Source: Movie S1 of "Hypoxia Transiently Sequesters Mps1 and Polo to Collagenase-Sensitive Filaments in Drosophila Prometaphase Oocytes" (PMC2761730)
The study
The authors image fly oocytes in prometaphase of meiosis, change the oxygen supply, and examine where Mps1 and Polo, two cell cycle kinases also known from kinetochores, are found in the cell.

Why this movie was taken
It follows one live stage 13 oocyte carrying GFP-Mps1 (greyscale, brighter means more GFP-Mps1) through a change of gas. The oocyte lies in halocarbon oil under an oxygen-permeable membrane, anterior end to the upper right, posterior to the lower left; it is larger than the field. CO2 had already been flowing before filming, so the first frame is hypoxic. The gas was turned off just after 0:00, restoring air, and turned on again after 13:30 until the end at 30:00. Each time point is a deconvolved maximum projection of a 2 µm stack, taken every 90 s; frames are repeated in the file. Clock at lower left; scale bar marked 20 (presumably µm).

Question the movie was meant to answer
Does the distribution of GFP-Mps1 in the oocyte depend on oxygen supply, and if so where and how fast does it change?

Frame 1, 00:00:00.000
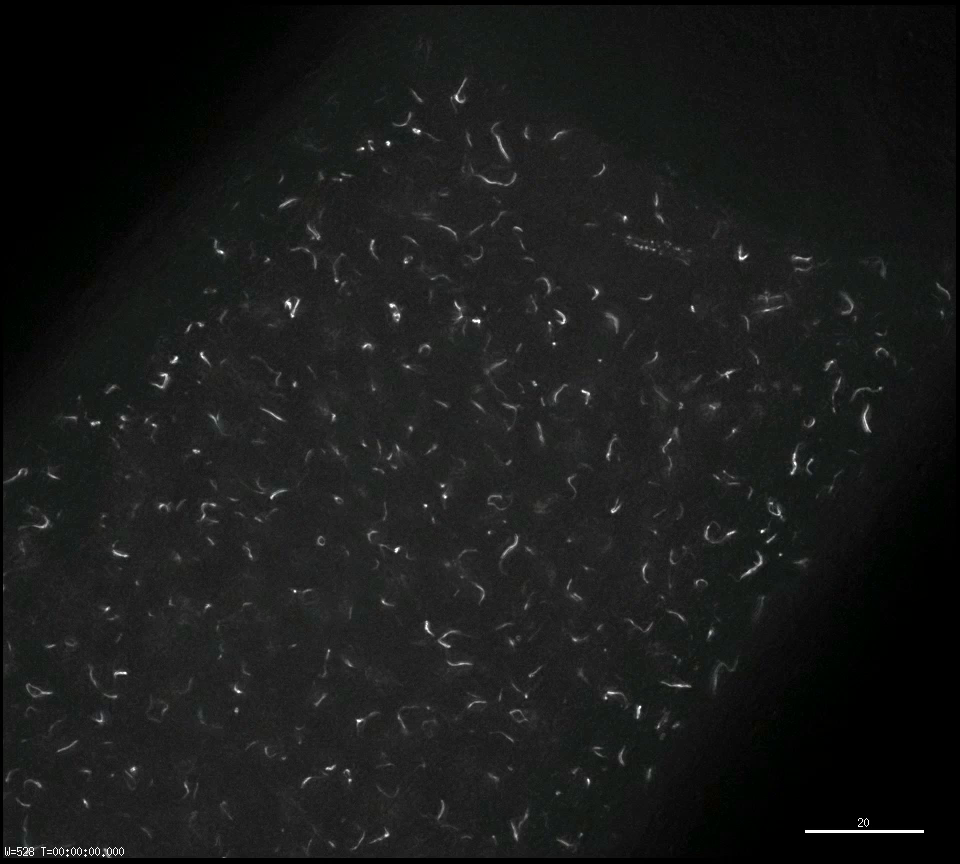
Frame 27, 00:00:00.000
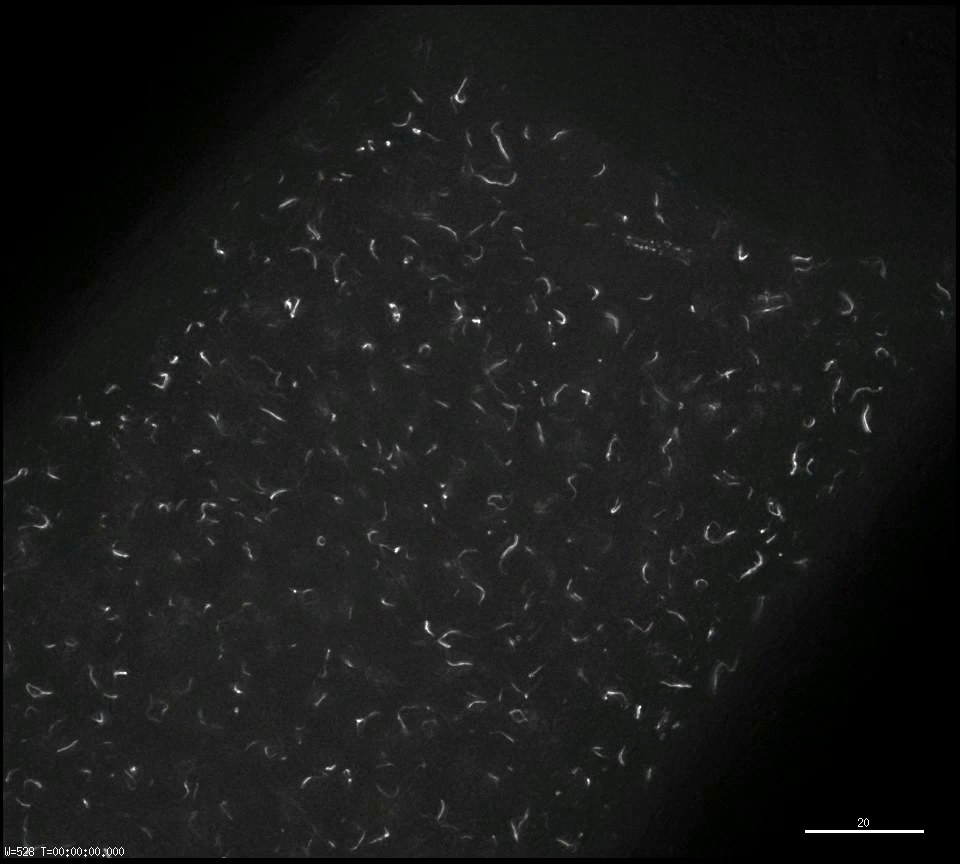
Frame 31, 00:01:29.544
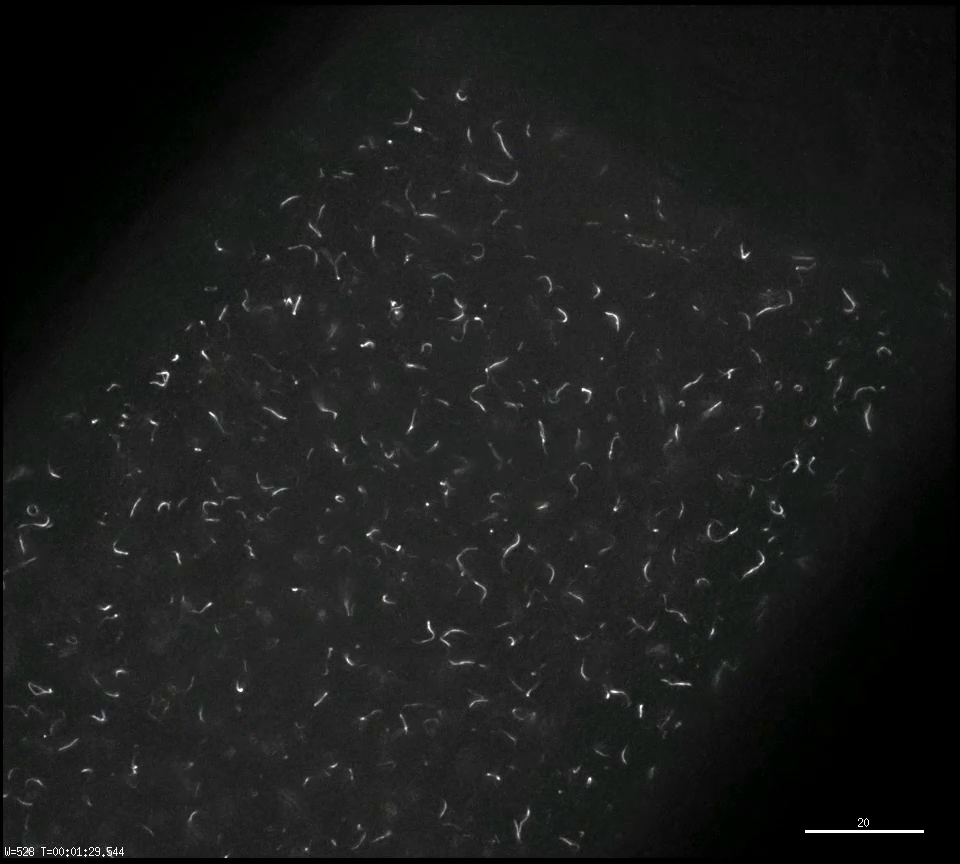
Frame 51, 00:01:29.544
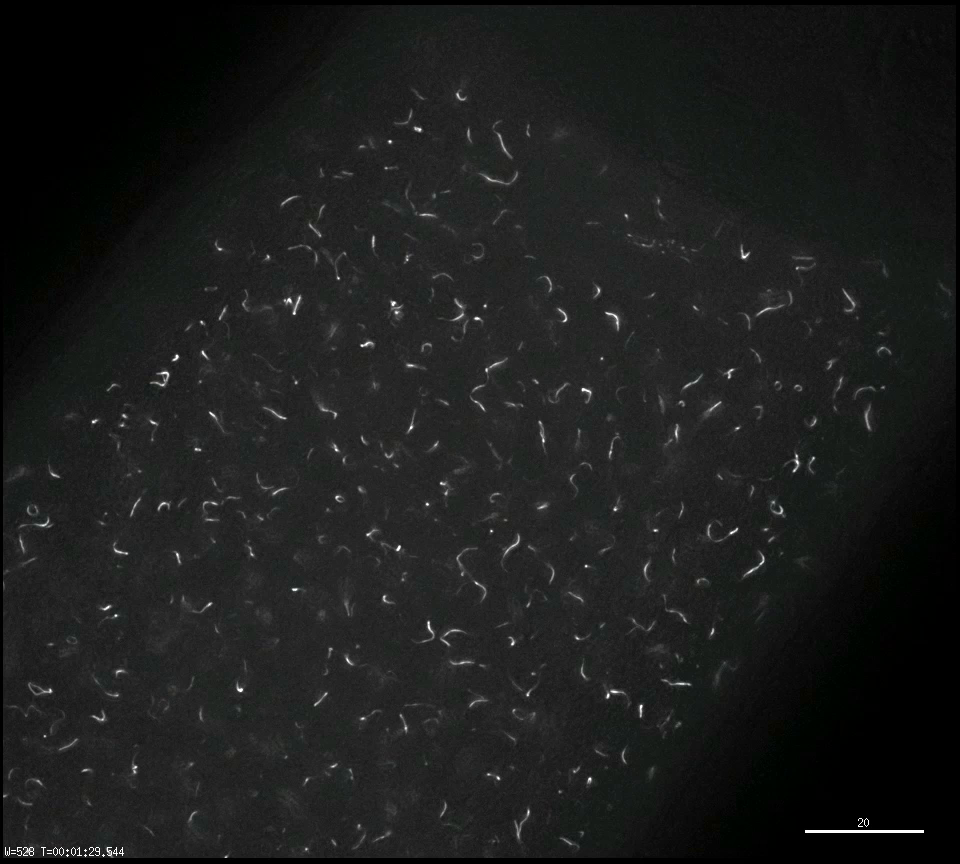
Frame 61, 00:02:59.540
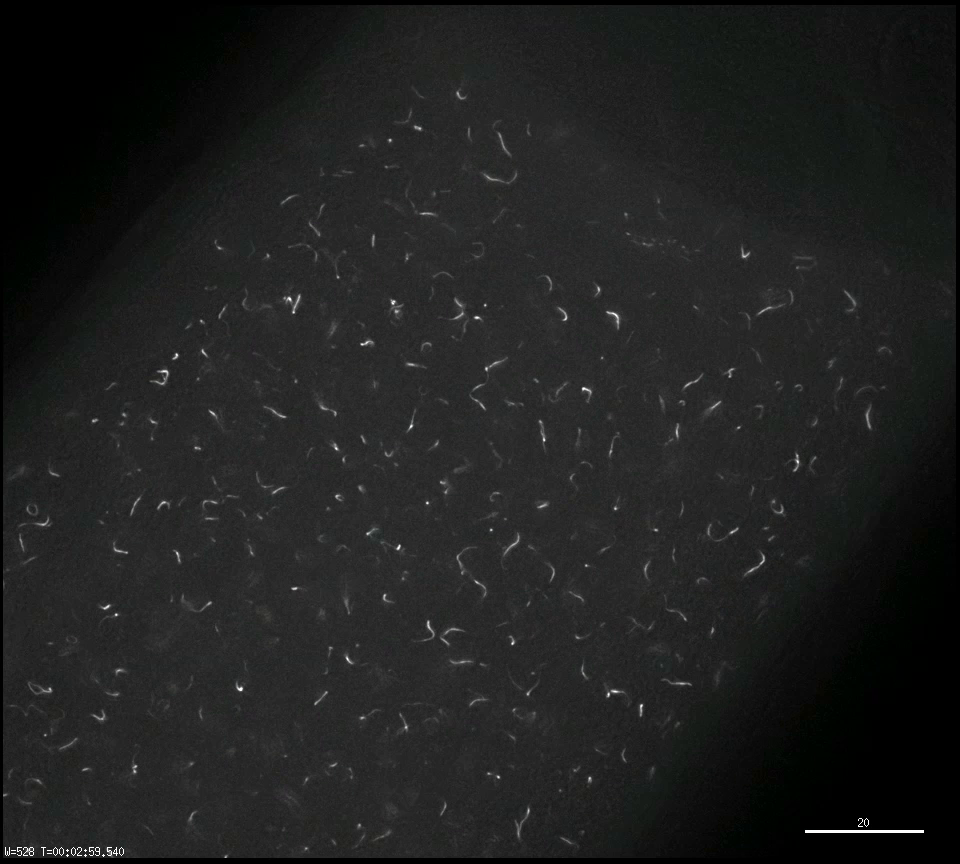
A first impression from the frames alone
Release and capture follow different orders: both pools lose Mps1 together in air, but the spindle recovers minutes before the filaments. Seen: in air, spindle dots and filaments dim over the same samples. After CO2 returns, spindle dots are present by 15:00-16:30, while the first cytoplasmic specks appear only at about 21:00. Filament loss starts within about 3-4.5 min of the gas change, but reassembly lags about 7.5 min. Inference: one reversible affinity switch with a single threshold does not easily explain this. Possible explanations are a nucleation barrier for filaments, two separate triggers (for example early acidification and later oxygen or ATP depletion), or different thresholds at the two sites. Slower gas exchange in one direction could also give the lag, but would not by itself separate the two sites.

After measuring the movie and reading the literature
Kinetochores regain Mps1 minutes before cytoplasmic filaments
In one filmed fly egg cell starved of oxygen again, the kinase Mps1 returned to spots on the meiotic spindle several minutes before it coated filaments in the rest of the cell, but the movie does not show that the two sites lose and regain it in opposite or different orders.

Low oxygen moves Mps1 in fly oocytes onto cytoplasmic filaments and onto the meiotic spindle. The first reader saw both fade together in air but the spindle recover earlier, and argued against one reversible switch.

Limits come first. This is one oocyte and one cycle. No other movie contains both sites, and cause cannot be tested here.

The early recovery of the spindle is real. Using one measure for the spindle and for 45 equal pieces of cytoplasm, none of the 45 starts or reaches half-rise before the spindle: 21.0 min against 24.3 to 28.3. It is not that bright spots are easier to see: at 19:30 the spindle has a third of its final contrast, the best cytoplasmic window 5%. All six spots present at 18:00 can be followed to the end. Filaments near the spindle do not start earlier than distant ones.

'Together in air' is not settled. Ten spindle foci and 252 filaments of equal brightness have similar half-times, 2.7 and 3.0 min. But the window measure puts the spindle ahead of all 45 windows, by 0.3 to 2.3 min. With 90 s sampling, the spindle may lead in both directions, and then there is no difference in order to explain. Moreover, the structures differ: a dozen average-brightness foci and rods fade, while six to eight round spots return and become the brightest features. The authors note this change and call only the later ones kinetochores.

The simplest account is two sites, with kinetochores needing less or briefer hypoxia than filaments. One signal with two thresholds is enough. The paper's Figure S1 supports this: its 'No Filaments' oocyte has Mps1 foci at the chromosomes while the cytoplasm is diffuse, although its condition is not given. The slow clearance in air needs no new rule, since the authors say hypoxia sets in much faster than normoxia returns. A nucleation barrier is unlikely, because filaments reappear in their old places. An early acid signal is open, since diffuse light falls before filaments load.

Against this account, spindle foci were only average when filaments were bright at 0:00. A change in the kinetochores between exposures would explain it, but Figure S1 also shows bright chromosomal foci with filaments, so I give that history effect 15%. Dots just before the gas are marginal.

The paper gives the filament delay, the changed spindle pattern and a picture of the intermediate state, but not the order or its timing. What is new is a measured lead of a few minutes in one cell: modest, and a useful lead for a repeat in N2 with a chromosome marker.

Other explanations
1. Filament nucleation barrier, about 10%. Against: filaments return at old sites (correlation 0.29 at best shift; other shifts mean 0.00, SD 0.03) and light up along their length. Cooperative loading on a lasting scaffold is not excluded.
2. Two triggers, acid then oxygen/ATP, about 15%. For: diffuse signal falls by 15:00, also in filament-free neighbouring tissue, though blur, pH and redox cannot be told apart. Against its need: filaments also form in N2 and azide. Kinetochore timing in N2 is unknown.
3. Kinetochore change between exposures (meiotic progression, priming, loss of tension), about 20%, can add to the main account. For: weak foci at 0:00, bright at 30:00, marginal dots at 13:29. Against: Figure S1 has bright chromosomal foci with filaments without a known second exposure.
4. Focus, about 10%. For: spindle drifts and narrows, stack only 2 um. Against: 6 of 6 linked spots brighten progressively; Figure 2B/2D, from 10 um stacks by the legend, show the same difference.
5. Detection bias or local gas gradient, under 5% each: excluded by end-point scaling and distance bins.
6. Slow gas washout: stated by the authors; explains slow clearance, not the split on capture.

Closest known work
Nearest, opened: PMC2761730 (source). Same: reversible hypoxic Mps1 at both sites, filament timing, changed spindle pattern, and a picture of chromosomal foci without filaments. New here: only the measured order and lead in one oocyte. 
PMC11809923 (passages opened): MPS1 at kinetochores of stage 14 Drosophila oocytes, higher in colchicine; the passages returned do not treat hypoxia or ooplasmic filaments. PMC13245919 (passages opened): C. elegans linear elements; CZW-1 already on chromosomes while the cytoplasm has only puncta - a similar order, but developmental, another protein and species, not oxygen. PMC1343549 (abstract opening only): anoxic C. elegans embryos. PMC1914070 and PMC11075555 were unavailable; the embryo Mps1 hypoxia work (source ref. 21) was not opened, so prior report there is not excluded.

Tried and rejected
Different release and capture orders as a firm claim: rejected, because release order depends on the statistic and the foci differ in form. Sensitivity artefact and anterior-first gradient: rejected. Loading before gas at 13:29: too weak. Fixed-position traces of spindle spots: misleading because of drift, replaced by linking. Movie S2: automatic measure swamped by round bright granules; by eye filaments by about 3:45 of gas at 37 C, so the filament lag is not fixed. Movie S3: Polo spots strengthen after CO2, but mitotic entry coincides.

